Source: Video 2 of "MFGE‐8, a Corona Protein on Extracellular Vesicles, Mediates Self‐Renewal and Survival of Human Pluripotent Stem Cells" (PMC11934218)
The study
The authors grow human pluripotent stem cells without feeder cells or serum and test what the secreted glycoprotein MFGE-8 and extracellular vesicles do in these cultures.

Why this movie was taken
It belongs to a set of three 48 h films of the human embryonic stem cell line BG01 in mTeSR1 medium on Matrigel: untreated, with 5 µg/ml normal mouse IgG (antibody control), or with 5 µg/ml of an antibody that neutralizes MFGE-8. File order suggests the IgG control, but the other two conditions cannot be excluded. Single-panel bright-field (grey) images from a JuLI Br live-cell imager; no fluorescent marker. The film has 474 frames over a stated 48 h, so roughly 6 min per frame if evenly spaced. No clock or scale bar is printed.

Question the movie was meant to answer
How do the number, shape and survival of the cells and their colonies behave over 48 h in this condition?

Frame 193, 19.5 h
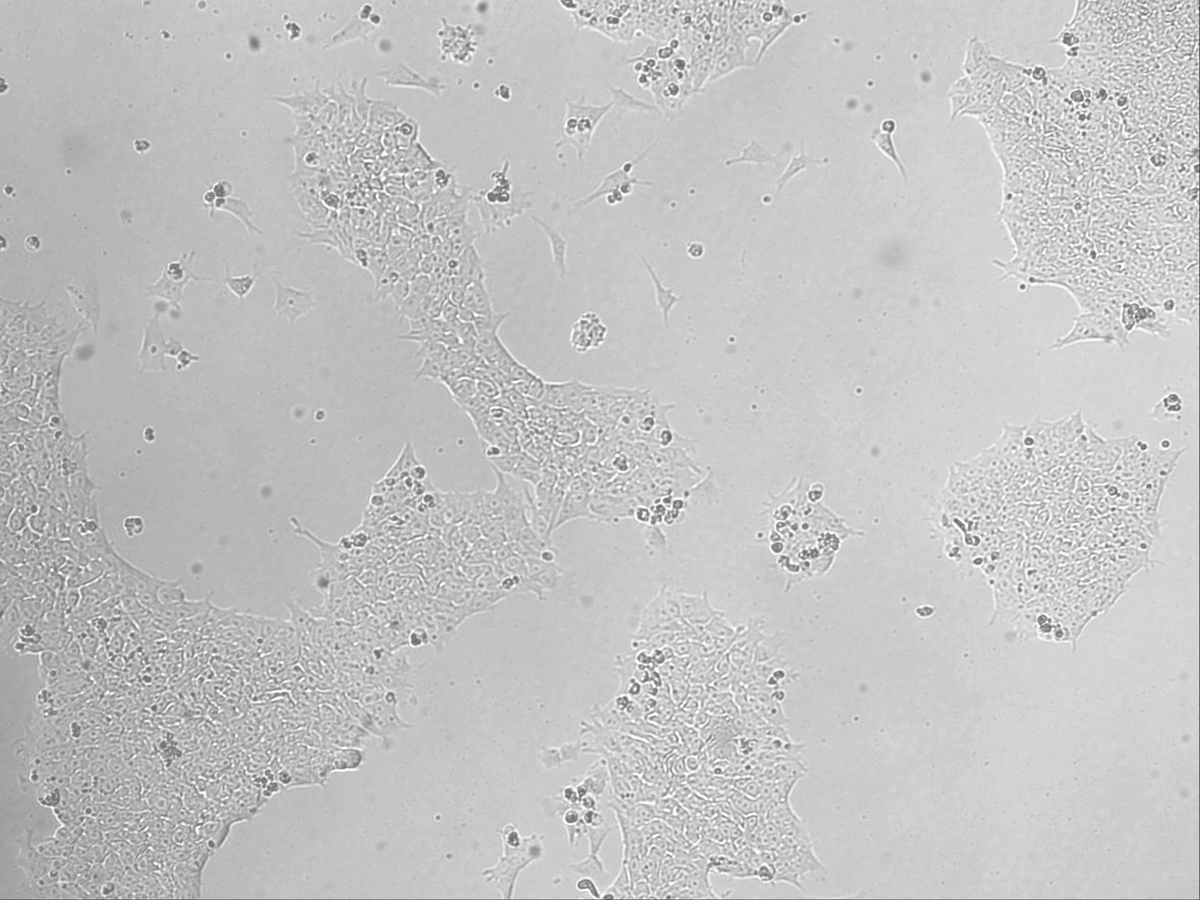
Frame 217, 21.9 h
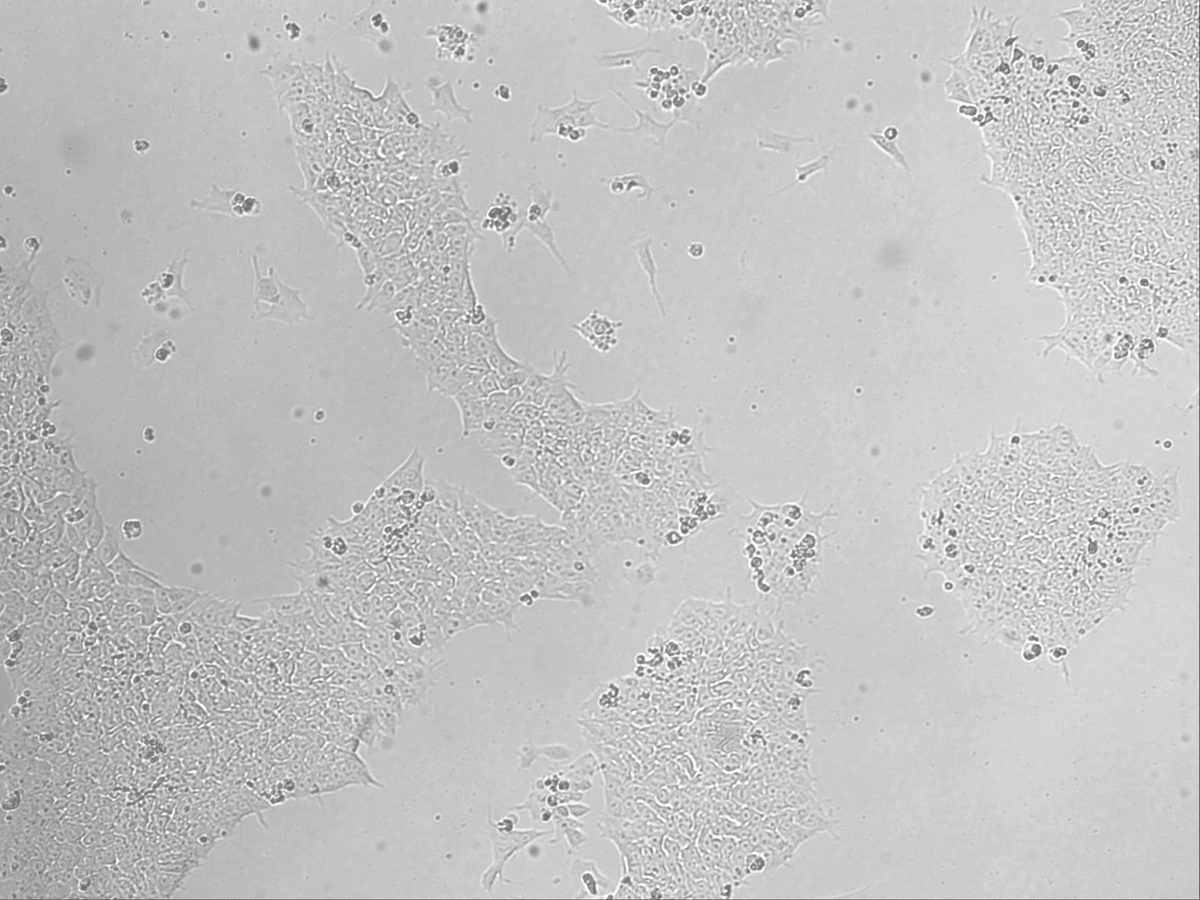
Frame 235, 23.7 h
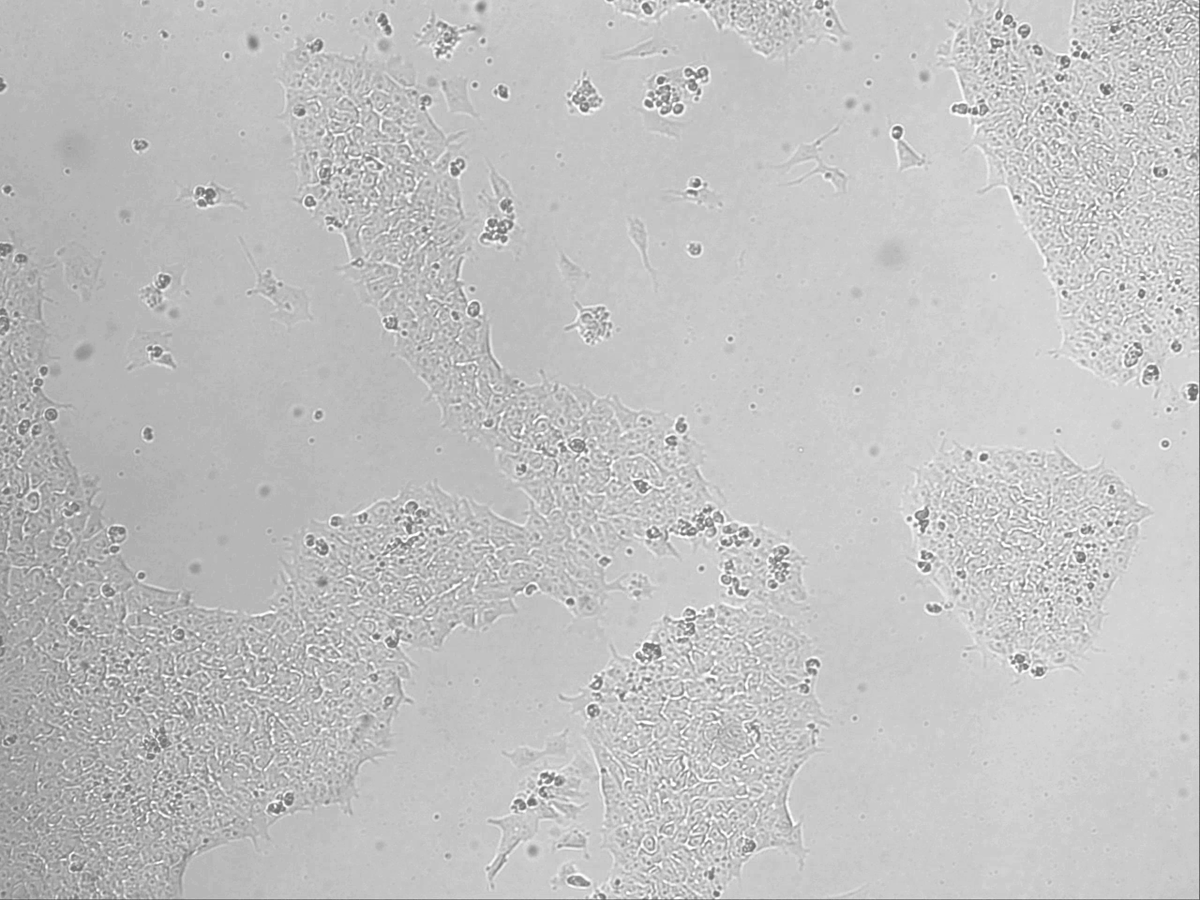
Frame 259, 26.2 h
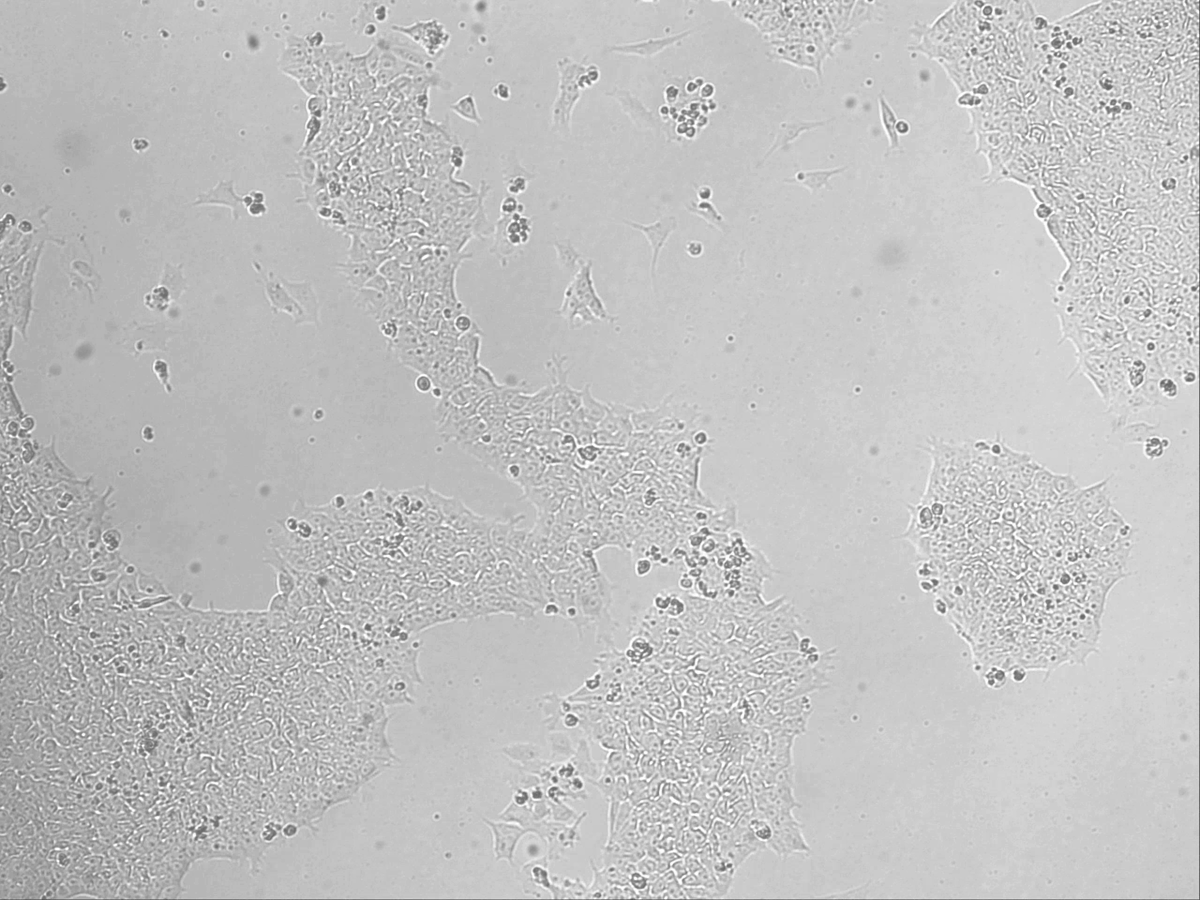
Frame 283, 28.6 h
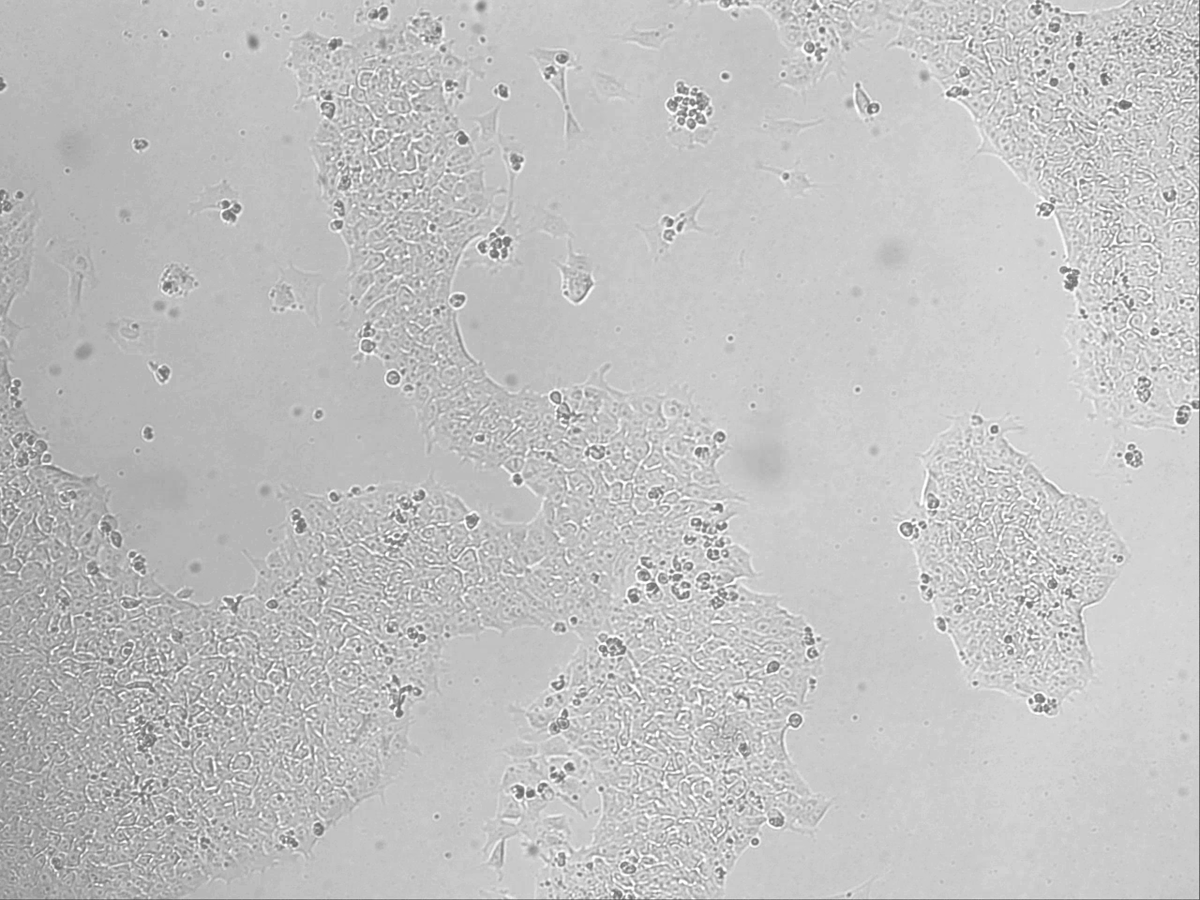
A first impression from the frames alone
Daughters of an isolated division bleb for hours, recover, then repeat the cycle. Seen: a lone cell rounds and pinches at about 18.3-18.9 h, the pair stays lobed for about 5 h, respreads by about 25-26 h, becomes lobed again at about 29 h with dark bodies appearing, and a spread cell is present again by about 33 h. Established: hESCs can bleb reversibly through myosin activity. Repeated blebbing long after attachment, following division, differs from blebbing at plating. Inference: post-mitotic cells without neighbours may oscillate near a survival threshold, perhaps with one daughter lost in the second episode. Identity across 0.6 h gaps is probable, not certain.

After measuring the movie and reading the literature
Divided lone stem cell bubbles, recovers, bubbles again
After one lone human embryonic stem cell divided, the pair stayed covered in surface bubbles for about five hours, flattened, then bubbled for three more hours with dark fragments before a flat cell re-formed; four other divisions in the open did not visibly do this.

What cannot be tested comes first: the films carry no caspase, myosin or nuclear signal, so cause and mechanism stay open, and the full sequence rests on one lineage.

A single cell on bare matrix rounds at 18.6 h, pinches into two at 19.2 h, and by the next distinct image is a cluster covered in small beads. It keeps that look for four to five and a half hours, then flattens by about 26 h. At 29.5 h it contracts and beads again, now with dark bodies, and by 33.2 h a flat cell with an attached dark body is present. Grey-level spread and dark-pixel fraction rise, fall, rise and fall accordingly; area follows clearly in the first bout, less in the second. The observation is confirmed, with one correction: the film has only 79 distinct images, about 36 min apart.

The first bout is not ordinary death. A cell dying in the same field goes from beads to fragments within two hours and then lies as a small motionless sphere. Nor was the pair replaced: a pale migrant touches it but remains separate. The second bout is less clean. Dark bodies suggest loss of one daughter or part of it, newcomers later join, and one cell at the site fragments at about 38 h.

Division is at most one trigger. Of five divisions outside the colonies that I followed, only this one led to long blebbing: two in this film gave flat daughters within one or two images, and two in the third film gave four flat cells when next sampled, 2.7 h later. Three of four blebbing units in this film had no division seen at onset, one of them beaded for about 14 h. Relapse occurred in two of four, the second complicated by attached debris. Contact coincides with recovery once and fails once. Zero of two other films showed the whole sequence, though the search missed visible cases here.

The source paper reports bulk growth and death only. The nearest papers already hold the ingredients: daughters often die after division, with detachment at mitosis proposed as the trigger (PMC4110749), and human embryonic stem cells show reversible blebbing at plating, sometimes followed by attachment, detachment and fatal blebbing (PMC6414319). What remains new is the hours-long, repeated and survived course after a division in settled culture, in one case. I rate it a new case of a known kind.

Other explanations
1. Pair died and was replaced by migrants: against, continuous track with the migrant separately visible; about 0.05 for bout 1. For bout 2 migrants do join by frame 352; about 0.15.
2. Bout 2 is a second mitosis: for, the object rounds at 286-292; against, only about 10.5 h after the first and no two-lobed figure; 36 min sampling could miss it; about 0.15.
3. Reversible apoptosis (recovery after starting to die): fits dark bodies plus a surviving flat cell; untestable without a caspase signal; about 0.1.
4. Failed cytokinesis, one binucleate cell: two lobes clear at 190, daughters not separable later; untestable without nuclei; about 0.15.
5. Light, focus or medium-change artefact: against, flat neighbours and debris look unchanged in the same images; about 0.03.

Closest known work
Nearest: PMC4110749 (opened in passages). Time-lapse of hESCs; after the first division post-plating both daughters died in 62% of normal divisions; ROCK inhibitor and cell contact improve survival after division; the authors suggest that detachment to complete division may trigger the dissociation response. Same: daughters at risk after division. Differs: no match for 'bleb' in the search of its text, no reversal or relapse in the passages read.
PMC6414319 (opened in passages): dynamic versus apoptotic blebbing of hESCs on Matrigel in mTeSR; 70% bleb then attach; 12% bleb, attach, detach and bleb apoptotically; dynamic blebbing ends with attachment and is controlled by myosin II drugs; blebs at cytokinesis mentioned. This already contains a bleb, attach, bleb-again sequence ending in death. Differs: fresh plating, 4 h, not after division in settled culture.
PMC5428844 (opened): in 4 of 24 pairs one cell died; no blebbing passage seen.
PMC4585647 and PMC5511046, opened in passages: neighbours and survival; mitotic errors; no blebbing passage returned.
PMC4743914 (searched): no match for bleb.
Ohgushi 2010 and Chen 2010: cited in the above, not found by search, not opened.
Left as new: the hours-long, reversible and repeated time course after a division in settled culture, in one lineage.

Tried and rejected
Six-minute analysis: invalid, images are held for 6 frames. Replacement by migrants: rejected for bout 1. Death only: rejected for bout 1 by the same-field dying cell. Blebbing as the usual result of isolated division: rejected, 1 of 5. Division as the only trigger: rejected, 3 of 4 blebbing units had no division seen at onset. Contact as the cause of rescue: 1 for, 1 against. Larger islands: one at (255,490) contracts and darkens at about 11-14 h and flattens on joining a colony, with dark bodies, so contraction and respreading is not confined to daughter pairs. Automatic count: 2 tracks in main, 0 in the others, with known misses.

